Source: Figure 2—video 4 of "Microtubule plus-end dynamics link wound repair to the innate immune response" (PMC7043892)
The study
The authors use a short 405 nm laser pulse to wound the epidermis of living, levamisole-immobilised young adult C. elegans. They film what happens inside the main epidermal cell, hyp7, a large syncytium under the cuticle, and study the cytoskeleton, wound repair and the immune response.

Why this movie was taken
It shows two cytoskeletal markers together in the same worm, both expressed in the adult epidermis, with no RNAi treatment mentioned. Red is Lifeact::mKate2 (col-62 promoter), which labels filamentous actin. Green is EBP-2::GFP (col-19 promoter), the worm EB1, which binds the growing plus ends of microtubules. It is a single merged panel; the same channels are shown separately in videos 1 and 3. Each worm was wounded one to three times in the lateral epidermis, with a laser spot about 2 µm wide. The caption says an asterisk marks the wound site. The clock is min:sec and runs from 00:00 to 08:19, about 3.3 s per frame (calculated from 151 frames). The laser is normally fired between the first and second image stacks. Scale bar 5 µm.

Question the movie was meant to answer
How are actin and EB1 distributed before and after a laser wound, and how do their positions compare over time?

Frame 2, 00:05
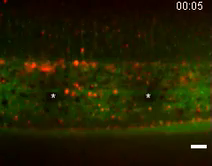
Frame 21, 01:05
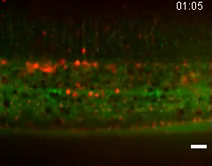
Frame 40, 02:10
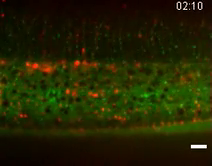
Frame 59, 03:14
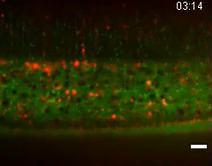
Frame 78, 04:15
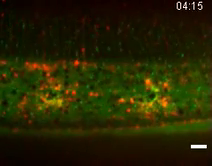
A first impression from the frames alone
EBP-2 recruitment comes in two waves, only the second accompanied by actin. Frames show: EBP-2 gathers at both cores by 00:21-00:45, peaks around 01:30-02:00, and falls to a low near 02:50. It rises again from about 03:14, when Lifeact patches appear. The first wave begins well before detectable actin and is already subsiding before Lifeact rises. Inference: two mechanisms may act in sequence, such as an early damage-linked binding or regrowth burst, then a second microtubule population coupled to the actin cortex. The notes say another recording of both markers lacks the early ring, so it may depend on wound size or distance from the seam.

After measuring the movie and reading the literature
Early green halo at wounds, before actin arrives
At 2 of 2 wounds in one worm, a green EB1-tagged signal appears by about 20 seconds, partly fades by three minutes, and is followed by the known larger build-up near the time actin arrives; what the early signal is has not been tested.

Three tests this claim needs could not be run: there are no z-stacks, no membrane or free-GFP marker in the same worm, and no tubulin-loss movie in the first three minutes. The one independent EBP-2 movie did not repeat it (0 of 1). What follows describes 2 of 2 wounds in one worm.

When the worm skin is punctured, EB1 (green EBP-2) and red actin are expected to gather at the hole. The first reader saw EB1 come twice, with actin only the second time. That pattern is present. In the separate green movie of the same recording, the left margin reaches 2.19 times its surround at 106 s and falls to 1.61 at 190 s; the right reaches 2.03 at 88 s and falls to 1.46 at 180 s. Raw values fall by a fifth while background stays level. No unwounded position, measured the same way, matches either wound, and masks chosen from earlier frames give the same dip. A cruder measure is weaker: one wound then lies inside the null range.

Actin is nearly flat during the first wave. It rises at about 156-170 s, some 20-27 s before the second EB1 rise. That rise is mostly in new places: the bright zones overlap only 17-26%, against 12% by chance.

The cause is inferred. I favour membrane or cytoplasm heaping up at the fresh edge. The authors' membrane markers gather at that time, comets are then least visible, and in another worm tubulin has largely left the area. But the first signal is no more static than the second, so immobility does not show it is a different kind. True EB1 binding remains possible. Focus contributes: landmarks show the depth shifted after the shot, and these proxies explain about 30% of the wave; a hump remains.

The paper says EB1 arrives within two minutes. Its 'two phases' are contraction speeds, on a kymograph that begins at 2 min, and its summary puts EB1 and actin together. The EB1 projection merges six minutes. I found no mention of a dip there, nor in four literature searches; an earlier EBP-2 study of this tissue returned no EBP-2 wound data.

Filming EBP-2::GFP with free red protein or a membrane marker, in z, with and without tubulin RNAi, would decide it. If free protein copies the early halo, or it survives tubulin loss, it is not plus-end recruitment.

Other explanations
1. True EB1 binding or microtubule regrowth burst, about 30%. For: comets are reported to accumulate within 2 min; MT tips probe the wound from 00:45 (Fig 3C); wave 1 is no more static than the accepted wave 2. Against: it starts when comets are sparse and tubulin is low in another worm.
2. Focus or depth change as main cause, about 20%; a contributor more likely than not. For: seam line, red texture and comets shift together; the decline correlates with the line at +0.81. Against: the rise anticorrelates (-0.80, -0.89), proxies explain only about 30%, and no unwounded position copies it. Proxies are from one strip and the dorsal band, so a local depth change at the wound is not excluded.
3. Autofluorescent scar, about 5%. For: an immediate scar is reported. Against: ARX-2::GFP wounds show no early rim (0 of 2), and the signal grows for 90 s then fades. Display settings differ.
4. Red bleed-through or bleaching, under 5%: no red counterpart, and background stays level.

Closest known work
PMC7043892 (opened, source): nearest. Same recording; reports EB1 within 2 min, membrane earlier, EB1 ahead at closure. New here: the partial fall at about 3 min and the mostly different location of the second rise, in one worm.
PMC5053806 (opened for keywords): EBP-2::GFP comets in the same tissue; passages returned describe comet dynamics and needle-wound actin rings, not EBP-2 at wounds. It warns that levamisole inhibits EBP-2 dynamics.
PMC10176212 (opened for keywords, no match; abstract seen): phosphoinositide accumulation at C. elegans wounds; different markers.
PMC7855202 (opened for keywords): review; microtubule role in closure little understood.
PMC13762749 (not opened; abstract opening): transient focal ESCRT-III at small epidermal wounds.

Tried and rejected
Against the reading: the mean of a 9 px core shows only a plateau and shallow dip. An unselected 95th-percentile measure gives a right-wound drop of 0.39, inside the null maximum of 0.46. Immobility failed as a discriminator (wave 2 equally static). Focus proxies explain about 30%. Video 5 ring mean never exceeds 1.07 early, falls to about 0.8, then climbs to 1.64; bright-margin masks there peak inside whichever window selected them (1.6-1.7), which is selection, not a wave. That movie has another microscope and a larger hole. 'Wave 2 with actin' is not exact: actin leads by 20-27 s. Drift, bleaching and colour leakage were rejected. Dynactin and membrane movies could not be opened (five-movie limit used).

